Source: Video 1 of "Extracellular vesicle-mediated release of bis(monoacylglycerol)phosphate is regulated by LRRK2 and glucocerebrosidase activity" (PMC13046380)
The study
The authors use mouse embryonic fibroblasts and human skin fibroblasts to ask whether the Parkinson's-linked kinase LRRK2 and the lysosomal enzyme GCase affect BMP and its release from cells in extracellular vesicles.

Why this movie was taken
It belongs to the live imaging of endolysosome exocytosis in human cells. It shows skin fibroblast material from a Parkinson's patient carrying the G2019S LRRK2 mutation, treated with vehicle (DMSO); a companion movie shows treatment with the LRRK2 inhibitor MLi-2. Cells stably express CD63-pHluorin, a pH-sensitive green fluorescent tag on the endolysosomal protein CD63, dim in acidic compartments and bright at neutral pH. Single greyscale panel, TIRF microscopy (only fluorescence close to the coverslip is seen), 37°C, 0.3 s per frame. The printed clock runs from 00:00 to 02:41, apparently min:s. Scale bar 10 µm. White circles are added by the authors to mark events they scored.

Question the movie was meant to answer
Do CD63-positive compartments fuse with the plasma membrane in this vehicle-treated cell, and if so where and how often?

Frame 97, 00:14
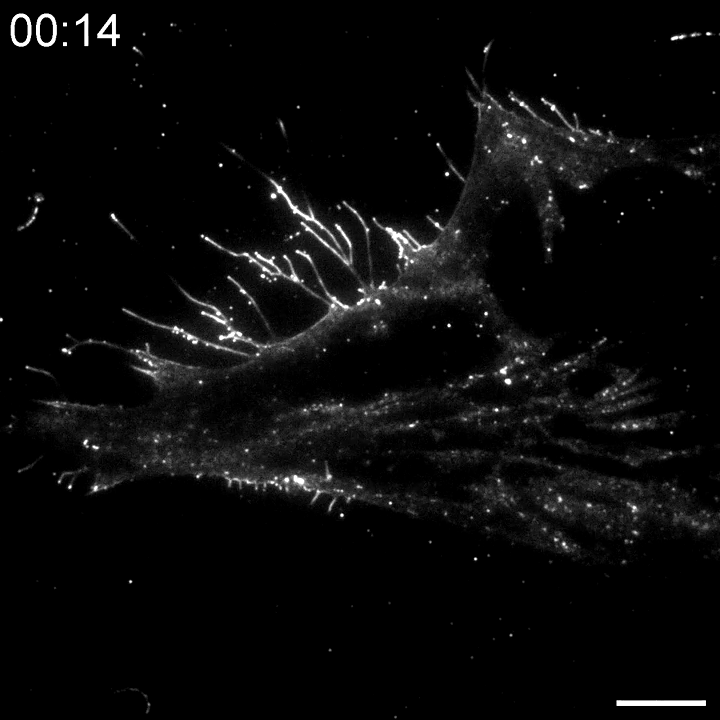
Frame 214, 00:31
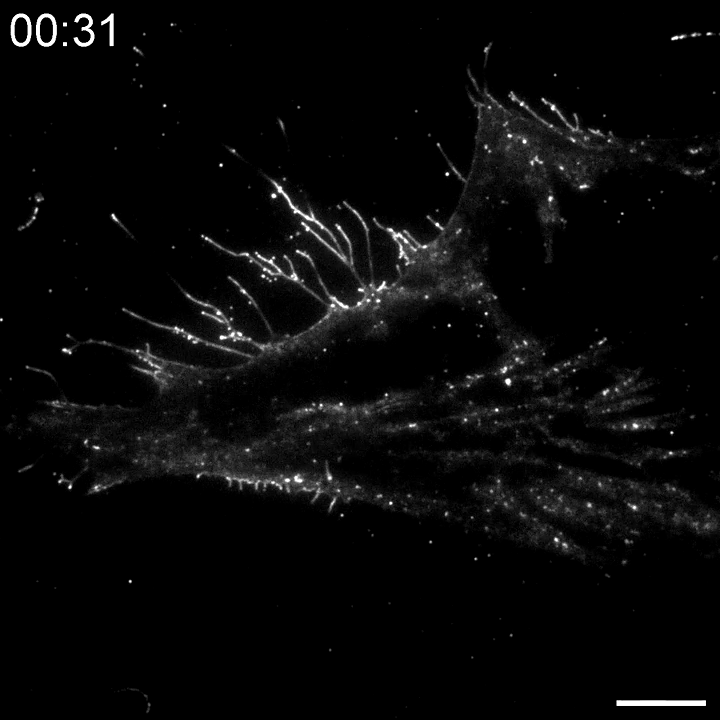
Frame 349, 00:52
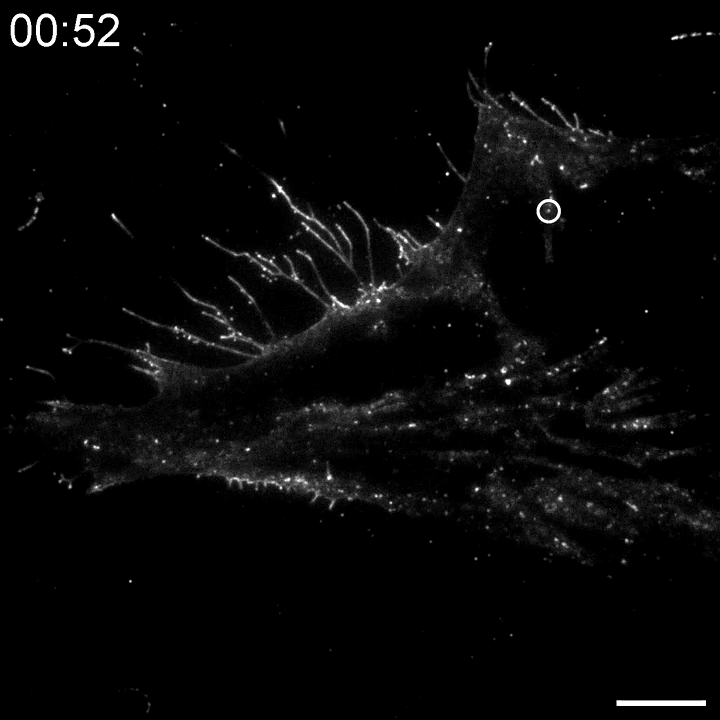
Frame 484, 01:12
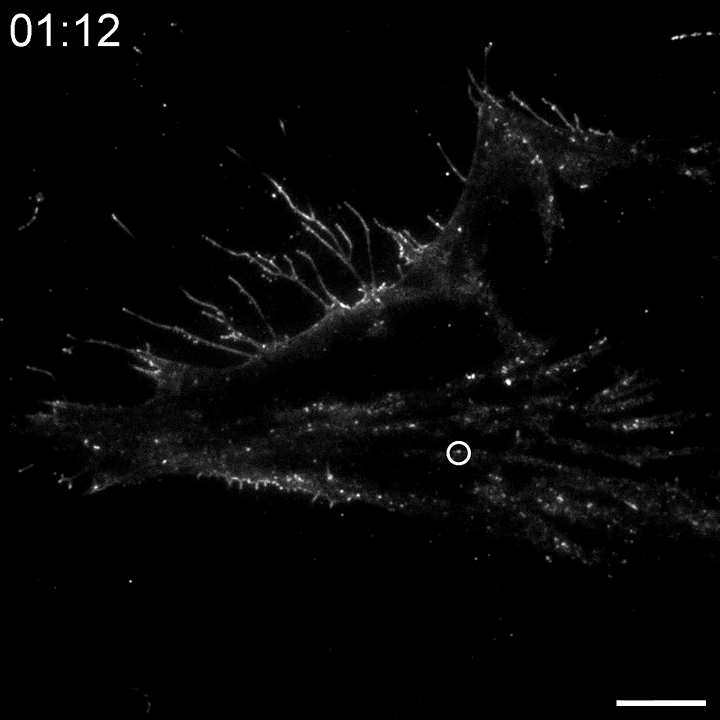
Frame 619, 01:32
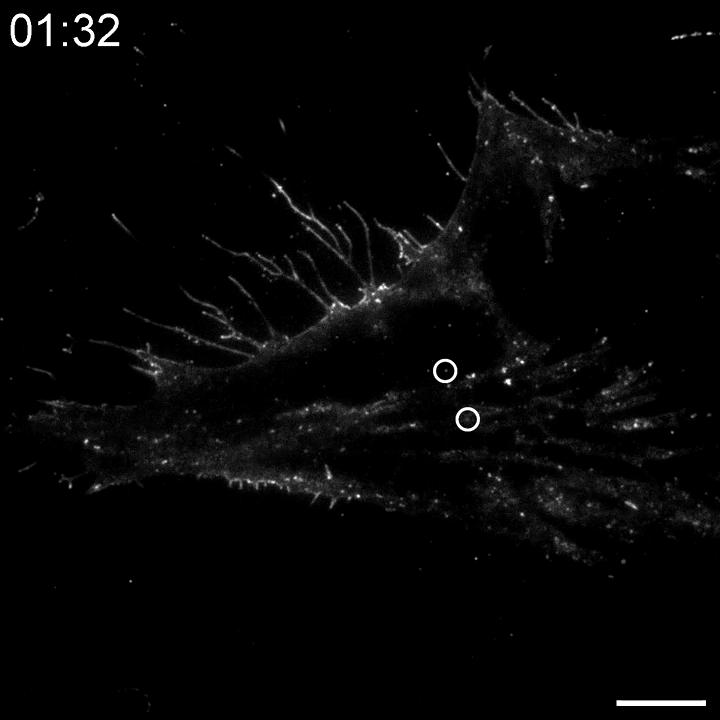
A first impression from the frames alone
An unscored margin cluster gains CD63 signal in repeated abrupt steps while the rest of the cell dims. Seen: the cluster becomes a bright compact patch near 00:14, 01:46, 02:12 and 02:22, with a smaller step near 00:51, and loosens over seconds to tens of seconds between steps. At 02:13 it is one of the brightest parts of the cell although fibres and most puncta have faded. Known: neutralising pHluorin gives a step rise, whereas gathering of already bright material should usually be slower. Inference: compartments may fuse repeatedly beside a persistent pool, or several may fuse with each other before opening. No circle falls here, perhaps because a bright background hides individual events, so the cell's event rate could be underestimated. Membrane settling onto the glass, or a brief focus or illumination change, could also give steps.

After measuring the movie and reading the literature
One spot on the cell edge flashes repeatedly
In one cell from a Parkinson's patient, a sub-micrometre spot near the cell edge flashed six times in under three minutes, each time much like a compartment opening to the outside, and the authors marked none of these flashes.

Limits first. The movie has one pH-sensitive colour and no membrane marker, so fusion cannot be proven here. Everything below concerns one site in one cell.

What is seen. Just inside the lower edge, along a row of short spikes, sits a persistent pool of bright CD63. It brightens abruptly six times, at about 14, 51, 75, 106, 133 and 142 s, all within 0.8 um. The first reader named five correctly and missed one. The pool itself fades over the movie, so there is no net gain.

Is it more than flicker? For large bursts, yes. At a high threshold the site has six bursts, against one when the movie is run backwards. Among 40 equally bright spots in the cell, 36 have none and four have one. At lower thresholds the advantage disappears: six against five reversed, then nine against ten. So the site also flickers, and only large bursts carry the claim. Four (14, 51, 106, 133 s) are sustained clearly beyond site noise, the 142 s burst is marginal and the 75 s burst is too brief to pass that test. Fibres elsewhere do not jump.

What it probably is. Rise within a second and decay over seconds resemble the seven circled events that could be measured; eight more could not. Burst height stays level while the fibres bleach to 15%. I infer an unbleached store, as expected if an acid-quenched reporter meets neutral fluid. Outward spread, which would favour fusion, is uncertain: two measures agree on one neighbouring burst only. I put repeated fusion at about 68%. The main rival, about 20%, is neutral compartments bobbing into the illuminated layer. Whether compartments arrive in turn, one reopens, or several join is untested.

Consequence. The authors circled 21 events and none here. If real, four to six more would add about 20-30% in this cell. Other strong bursts are also uncircled, so bright background is not established as the reason. Nothing tests the published group comparison.

Context. The paper gives counts only; Fig 7H shows this cell but another event, and its supplement has blots only. The closest opened paper, using the same reporter, saw no preferred sites; hot spots are known for other carriers near adhesions. Video 2, one treated cell, had no site with more than two strict bursts and cannot speak to LRRK2. This is a modest new case of a known kind. A red pH-insensitive tag and an adhesion marker would decide it.

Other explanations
1. Already neutral CD63 compartments moving into and out of the evanescent field, about 20%. For: also unbleached; one colour cannot separate depth from pH; time-symmetric flicker at this site at lower thresholds; spread not secure. Against: large bursts are asymmetric in time (6 against 1 at threshold 75).
2. Lateral gathering or merging of bright surface puncta, about 5%. For: puncta shift within the cluster. Against: constant burst height despite bleaching; no comparable adjacent loss for the 5 bursts passing the filter.
3. Membrane settling, focus or illumination change, about 4%. For: one global dip near 21.9 s; neighbouring margin fluctuates. Against: bursts are local and fibres do not jump.
4. Noise, compression or saturation, about 3%. For: saturation at 14.1 s; flicker at low thresholds. Against: 36 of 40 matched spots show no burst at threshold 75 and none shows more than one; random placement of 35 events gave 5 at one spot in 0 of 2000 runs.

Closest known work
Nearest opened: PMC5839777 (Verweij 2018). Same reporter, TIRF, 3 min; fusions scattered and 'we did not observe preferential sites for MVB-PM fusion' in HeLa. Left as new: one site in one fibroblast with six large fusion-like CD63 bursts within 0.8 um.
PMC6605799 (Fourriere 2019; opened): secretion hot spots beside focal adhesions, but for RAB6 post-Golgi carriers.
PMC4435734 (Sung 2015; opened): pHluorin-CD63 at ruffles and rear attachment sites; passages read do not describe repeated bursts at one spot.
PMC11605659 (opened): asks whether islet MVBs share insulin-granule hot spots and concludes the machinery differs.
Search abstracts only, not opened: PMC10250740 (insulin hot spots), PMC12077462 (amphisome secretion at focal adhesions), PMC11795275 (sequential compound exocytosis).
Recalled work on clustering of lysosomal exocytosis was not found by search and remains a lead that would lower novelty.

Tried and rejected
Broad margin averages diluted the steps. A full-frame detector ran out of memory and was tiled. Its roughly 2100 candidates were mostly dim flicker, moving puncta and filopodia, so they are not used as fusion counts. Peak time and width were unreliable for 8 of 15 circled events (ring overlay, weak signal). The outward-spread argument of my first draft was weakened after a test against site noise, as was the statement that nothing appears in reverse. The 117 s hump was not counted although it is large in the mean trace, because it did not pass the local detector. x 349, y 479 flickers on and off and was rejected. No periodicity is claimed from five intervals.

